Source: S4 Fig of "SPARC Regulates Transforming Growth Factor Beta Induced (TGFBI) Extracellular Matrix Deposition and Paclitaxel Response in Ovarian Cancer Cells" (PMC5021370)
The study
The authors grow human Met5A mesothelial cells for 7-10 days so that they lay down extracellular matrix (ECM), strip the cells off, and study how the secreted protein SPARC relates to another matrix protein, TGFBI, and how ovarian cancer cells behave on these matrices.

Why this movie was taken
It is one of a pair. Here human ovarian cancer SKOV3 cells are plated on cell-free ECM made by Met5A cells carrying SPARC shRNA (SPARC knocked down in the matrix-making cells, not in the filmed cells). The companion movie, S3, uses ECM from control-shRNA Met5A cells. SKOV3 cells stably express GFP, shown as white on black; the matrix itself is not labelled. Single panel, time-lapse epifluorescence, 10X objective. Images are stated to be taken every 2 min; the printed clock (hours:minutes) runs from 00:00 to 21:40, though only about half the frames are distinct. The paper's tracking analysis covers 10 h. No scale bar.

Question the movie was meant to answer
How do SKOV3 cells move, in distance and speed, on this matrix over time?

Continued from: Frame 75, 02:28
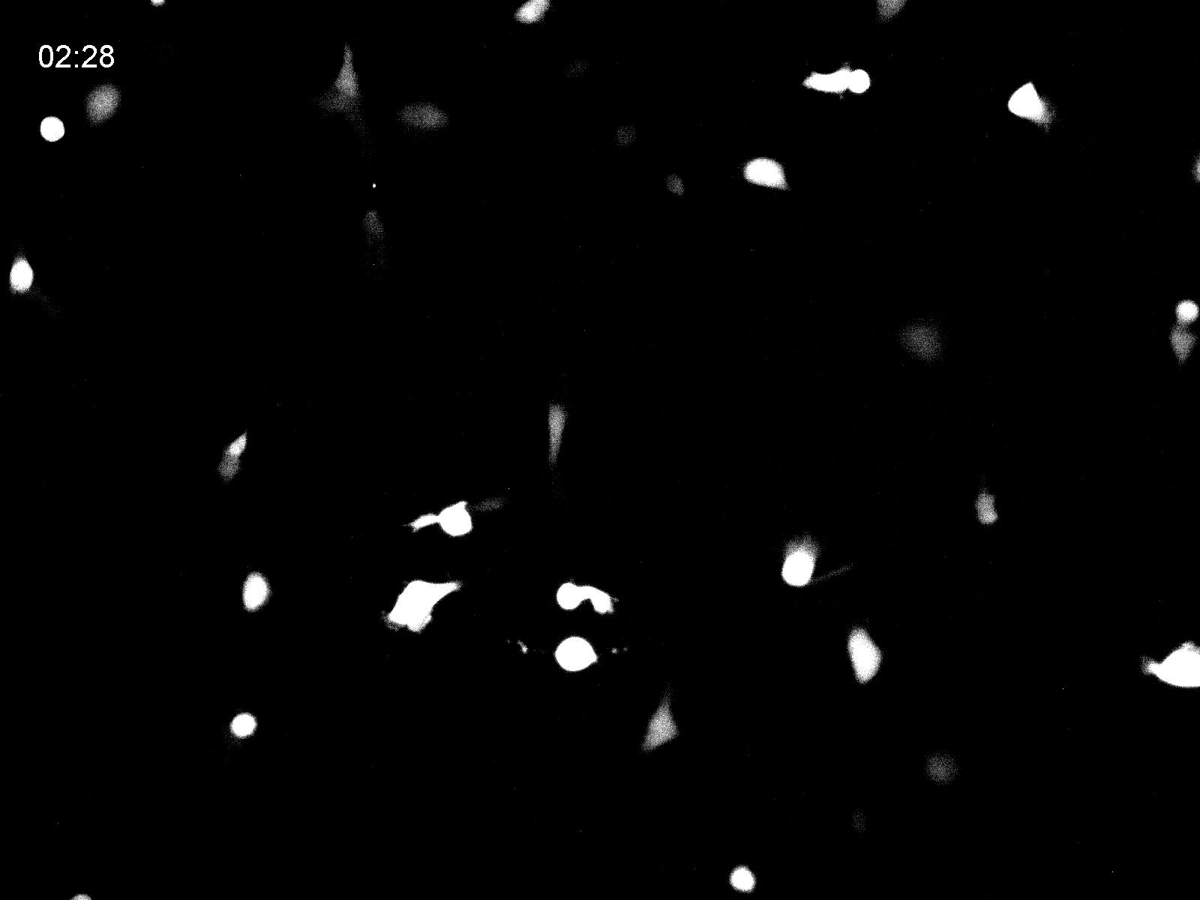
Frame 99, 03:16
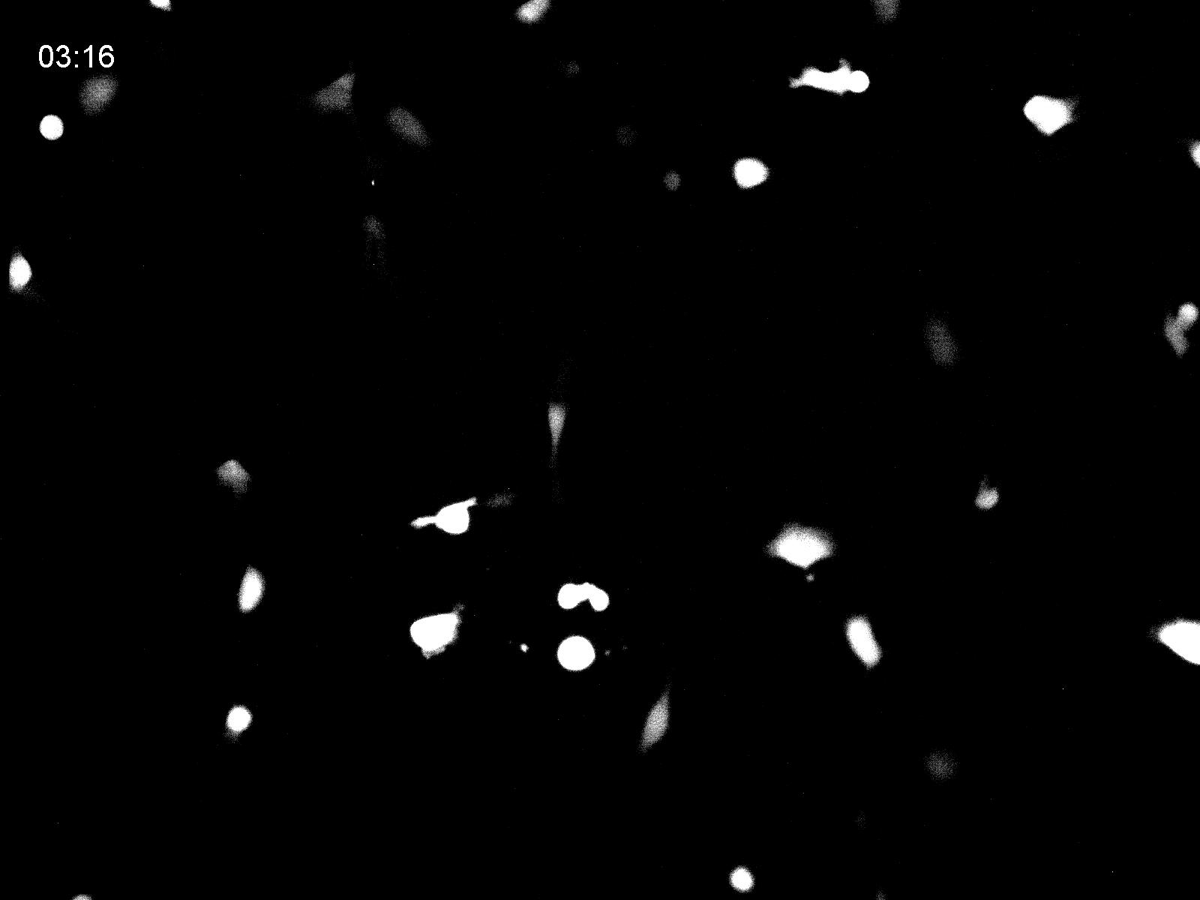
The diamond cell has settled on one front, and its body is now following. The dim fan on its upper side widens steadily while cytoplasm flows in, giving a broad crescent with a pointed rear. The trailing thread vanishes between 02:44 and 02:52, leaving a small GFP-positive remnant behind. Probably the lamella gripped matrix ahead, and myosin tension then broke the old rear contact. The compact cell at left finishes a similar sequence, withdrawing its bright upper tip as its body enters the lower-left lamella.

The large jagged cell shows the opposite case: it drops its upper-right point by 02:44, but its lobed fringe then shifts around its margin every few minutes. Protrusion without a stable axis gives it only a small net shift.

The dome-shaped cell becomes smoothly round and stays put beside its remnants. After roughly an hour of rounding it has neither divided, respread nor visibly fragmented, so mitosis, detachment and early death all remain possible.

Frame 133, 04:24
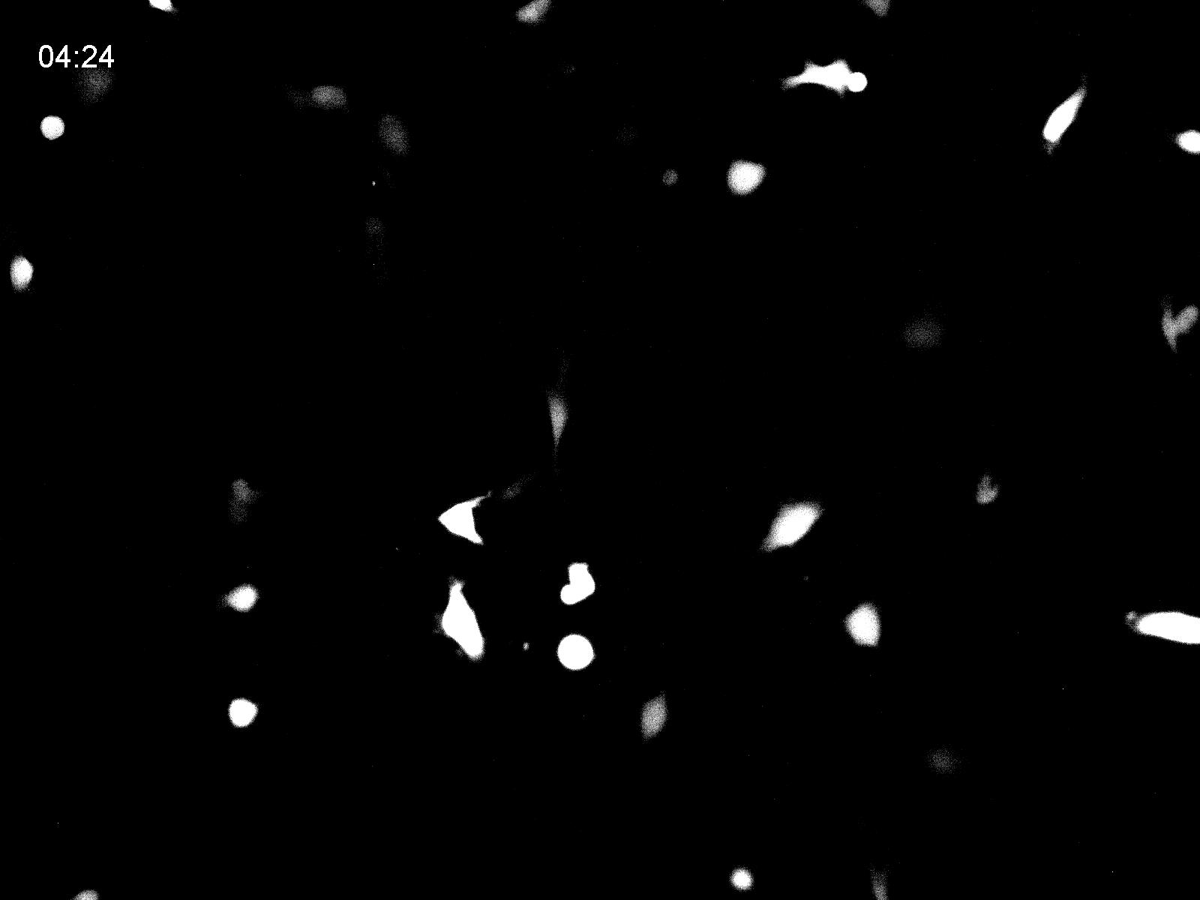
Front-rear axes are now turning as well as advancing: several SKOV3 cells narrow a broad margin and re-extend at a new angle. The diamond cell keeps moving away from its old remnant, but between 03:52 and 04:24 its crescent narrows into a slanted spindle with a lower-left tail. Its front was less settled than I said; actin growth probably became confined to one end as myosin drew in the sides.

The large jagged cell shifts toward the central pair while elongating upright, with a smaller lobed fringe. Just above it, a neighbour extends a new lower-right corner by about 04:12, then shortens its left process by 04:24, consistent with fresh grip preceding rear release. The upper-right polygonal cell also becomes a spindle, mainly by 03:52.

The dome-shaped cell stays round and stationary after more than two hours. That makes ordinary mitosis less likely, though a delayed division, detachment or early death remains possible.

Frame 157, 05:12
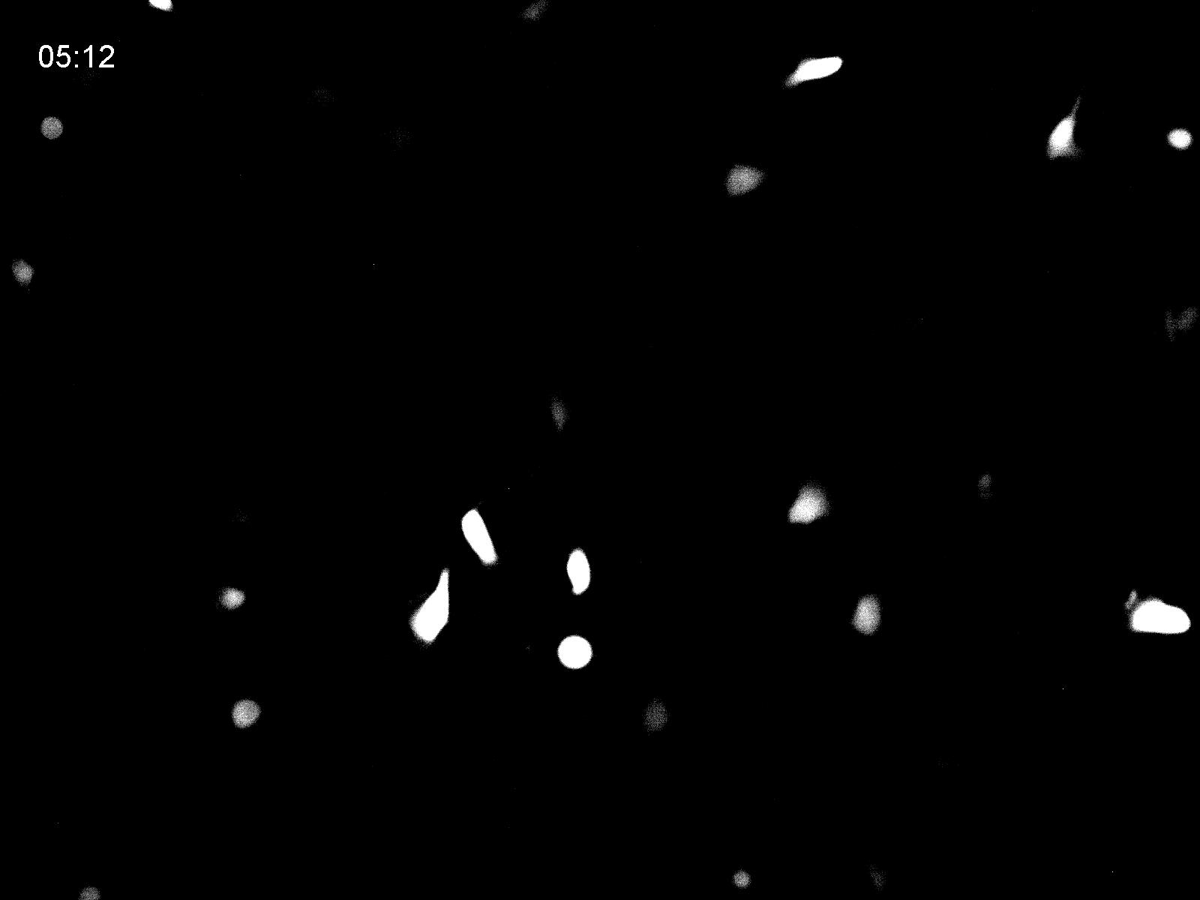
The SKOV3 cells are drawing in secondary processes and pulling themselves into compact, one-axis shapes, and several bodies advance as they do. The large jagged cell reverses: its lobed fringe reappears at the lower-left end by 04:48, its bulk moves that way, and a tapered rear remains at upper right, so its earlier shift toward the central pair did not last. Its upper neighbour extends its lower-right end first, then loses its upper-right process between 04:56 and 05:04 and becomes a smooth capsule displaced toward that extension. This repeats the sequence of new grip, then release under probable myosin tension.

The diamond cell continues toward its broad upper-right end as its tail shortens, and the upper-right spindle slides downward on a widening foot, trailing a thin process from its opposite end. Near the top edge, the spiky cell takes its long-standing round lobe into the main body by 04:56, then smooths into a slanted spindle. The right-edge cell shortens by withdrawing its far end.

The dome-shaped cell remains round and stationary after three hours; delayed mitosis, detachment and early death still look alike. Field-wide dimming after 04:56 makes vanished faint cells and margins uninformative.

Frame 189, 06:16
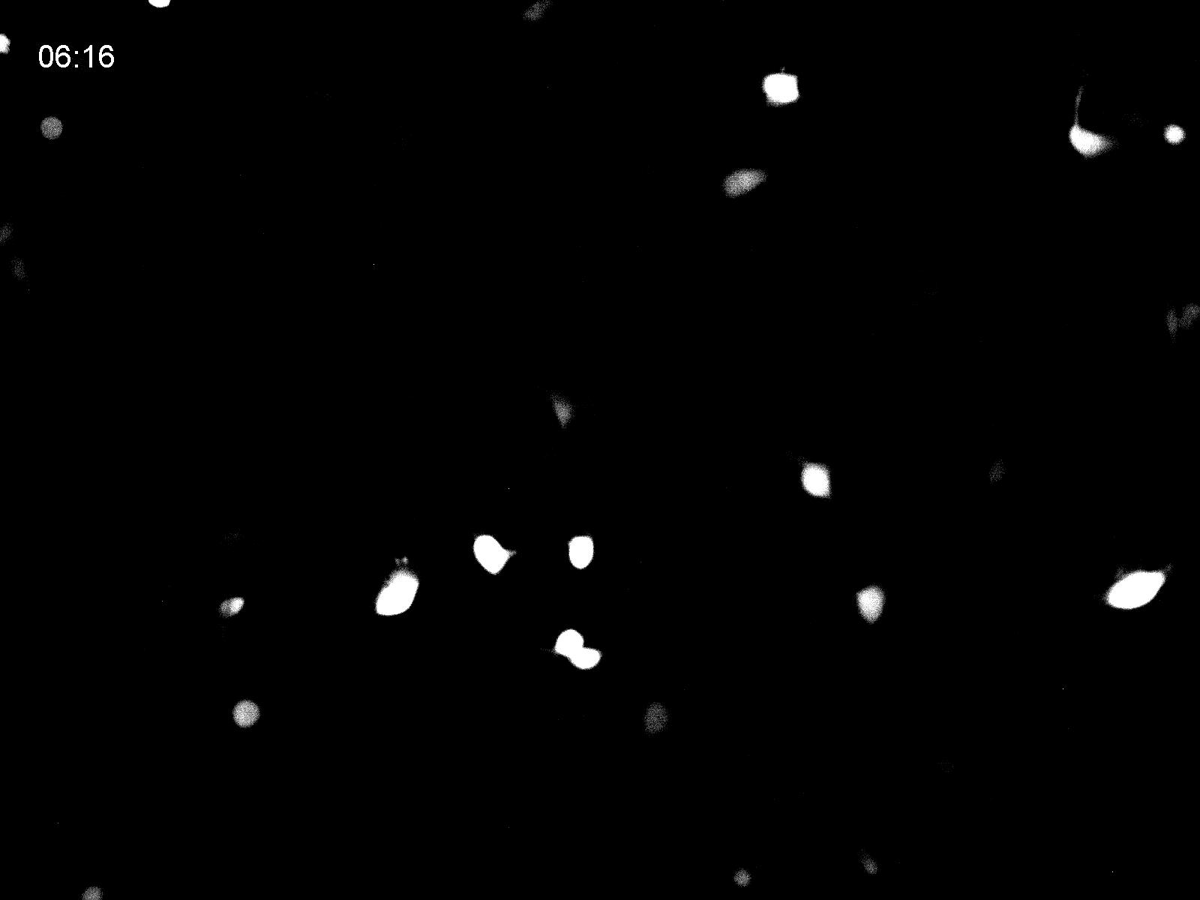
The long-rounded cell, formerly dome-shaped, divides. It is still nearly round at 05:36, a smaller lobe bulges from its lower right by 05:40 to 05:44, and by 05:52 two similar lobes meet at a waist, as expected if an actomyosin ring is pinching it. The shape change takes about a quarter of an hour after some three and a half hours of rounding, so entry into division was probably delayed, perhaps by spindle checkpoint arrest or imaging stress; GFP cannot show the chromosomes. The pair stays together, and complete separation is not yet visible. A thin process at its left side, present from 05:52, hints at renewed matrix contact.

Migration is still reorienting. The spiky cell near the top edge withdraws its bright right end by 05:36 and compacts back toward its former tail. The diamond cell instead moves on in its established direction, drawing in its lower-left tail and rounding up. The large jagged cell drops its upper-right taper, briefly grows a lower point, then moves away up and left with small blebs or ruffles on top. The upper-right spindle advances its broad foot rightward while its thin rear process still holds.

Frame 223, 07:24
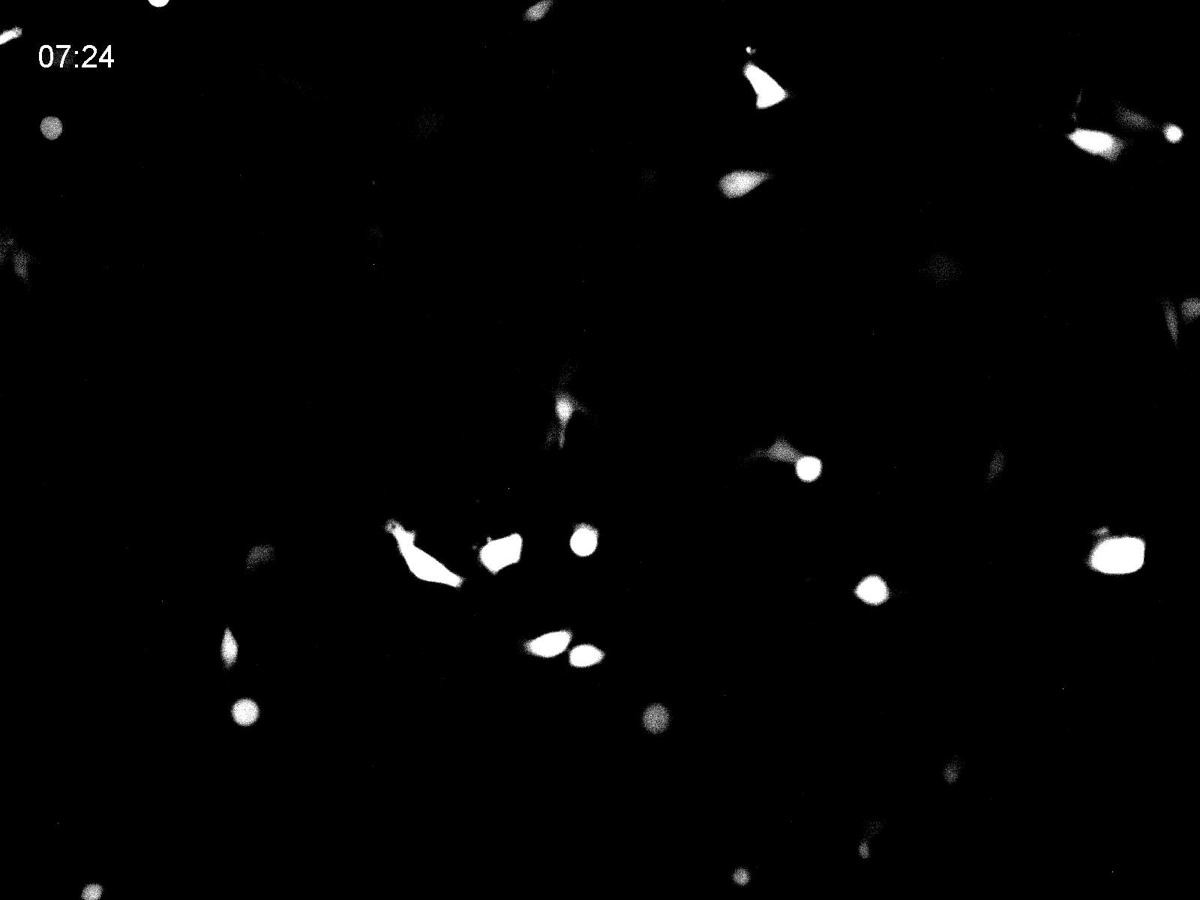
The divided cell completes its return to the matrix. From about 06:30 the two daughters flatten into tapered shapes, the left one extending away from its sister, and by 07:24 a narrow gap separates them. Adhesions dismantled for mitosis are probably re-forming; a thin bridge could remain below detection. This confirms a viable, though delayed, division.

Rear release frees other cells. The upper-right spindle's thin process fades into fragments, mostly after 07:00, while its body stretches along its front. The right-edge cell loses both tapers by 06:40, rounds with small blebs or remnants above, then re-spreads displaced up and left. The large jagged cell also compacts, then from 07:04 elongates steeply toward its right-hand neighbour, reversing direction again.

Engagement is still spreading. A small cell at left sends a dim lamella downward and flows into it by 07:12. Right of centre, the diamond cell has rounded and pushes a dim, widening fan from its upper left, beginning about 06:16 to 06:32, but its body has barely followed. The fan is probably a lamella still too thin to hold much cytoplasm; an overlapping dim cell is possible.

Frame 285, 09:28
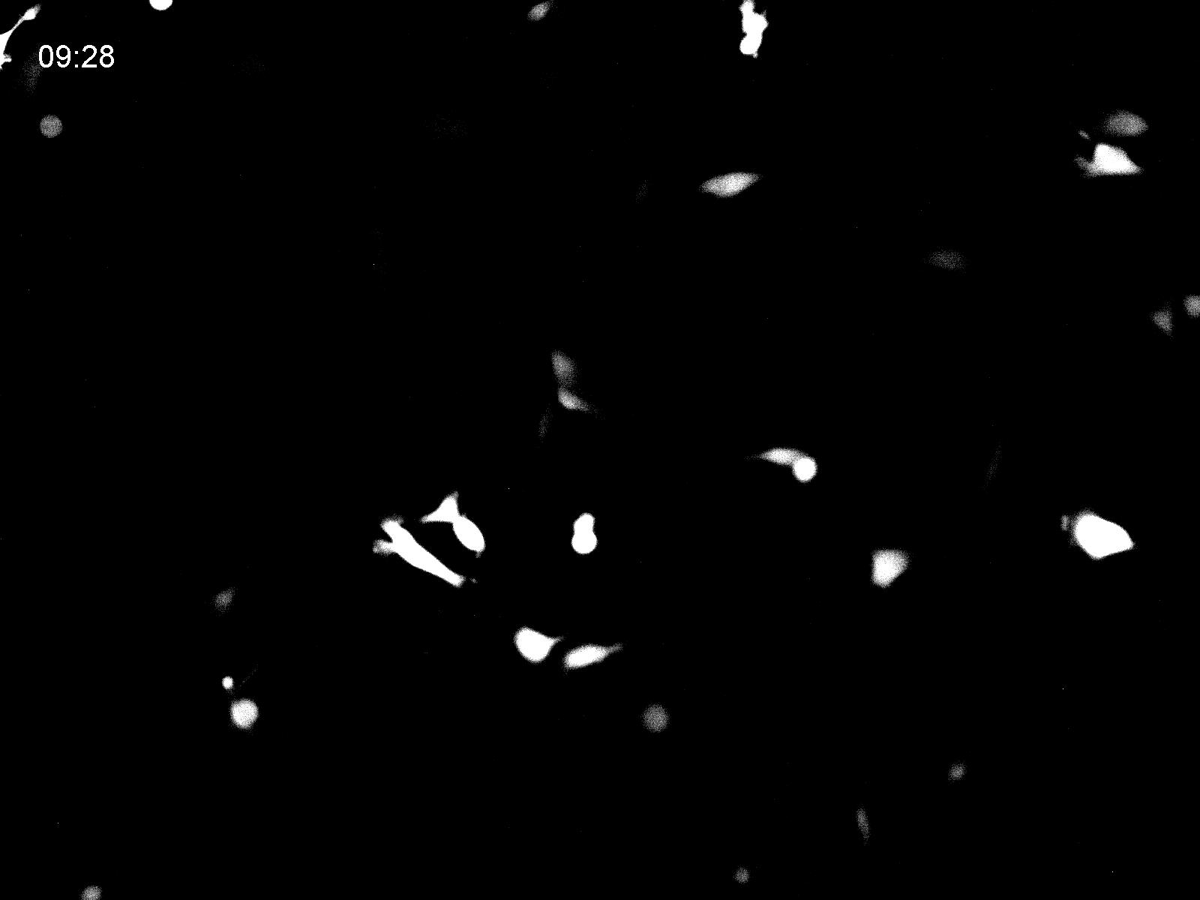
Two SKOV3 cells meet, touch and part. From 07:44 the large jagged cell's right-hand neighbour sends out a thin process toward it, the jagged cell grows a side branch back, and a narrow bridge appears by 08:24, thickening into an arch by 08:48. By 09:08 they have separated and lie nearly parallel, the jagged cell re-extending forked points away from the contact. This could be contact inhibition of locomotion, where touch locally suppresses protrusion, but both cells reoriented often before meeting, and the neighbour keeps its upper fan.

The spiky upper cell travels to the top edge, while the daughters move apart with persistent tapers. The diamond cell's dim fan brightens into a long arm joined to its round body, then begins to shorten; probably cytoplasm entered the process without pulling the body after it. The cell below it, which has crept steadily one way since the start, flattens into a polygon after 08:48.

The small spindle at left collapses to a bright bead between 08:24 and 08:48, consistent with detachment or death. The round central cell raises an upper lobe over more than an hour, far slower than the division seen here, so it looks more like a protrusion than cytokinesis.

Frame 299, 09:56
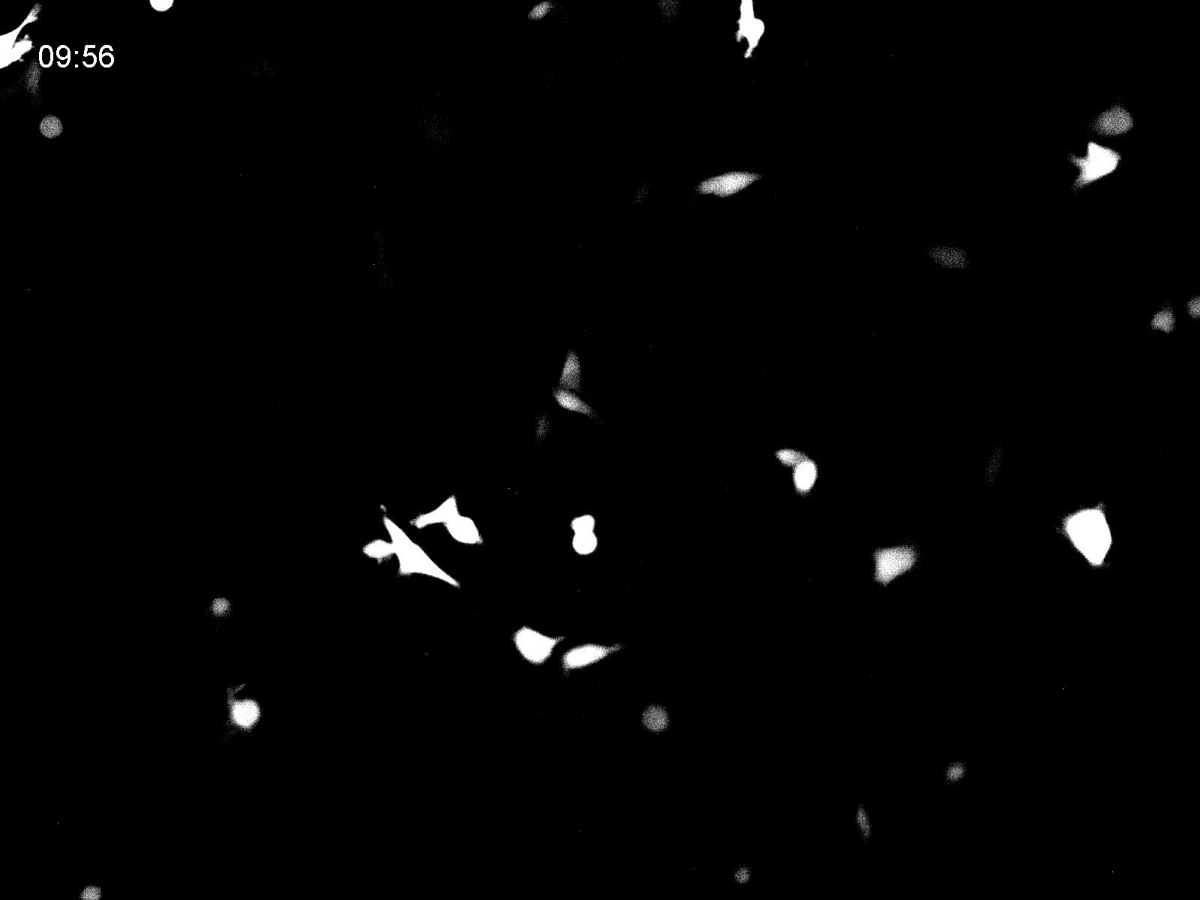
The SKOV3 cells are mostly turning their axes rather than travelling, as old corners are withdrawn and new ones form elsewhere. The large right-edge cell pulls in its right corner and by 09:52 has a lower point, swinging its long axis with little net shift. The bright upper-right cell loses its right taper by 09:44 and moves left, consistent with rear release under myosin tension. The diamond cell keeps shortening its upper-left arm while its round body stays put. The jagged cell sharpens its lower-right tail while one fork swells into a rounded lobe. Its former contact partner extends a process back toward it as its own lower body shortens, so their touch did not cause lasting avoidance.

The central two-lobed cell now has a sharper waist and more equal lobes, making cytokinesis more plausible than I allowed, though a large bleb remains possible. The bead at left is gone by 09:44, leaving fine threads beside the round cell. It probably detached or was drawn into that cell, so my reading of it as a collapsed cell is uncertain.

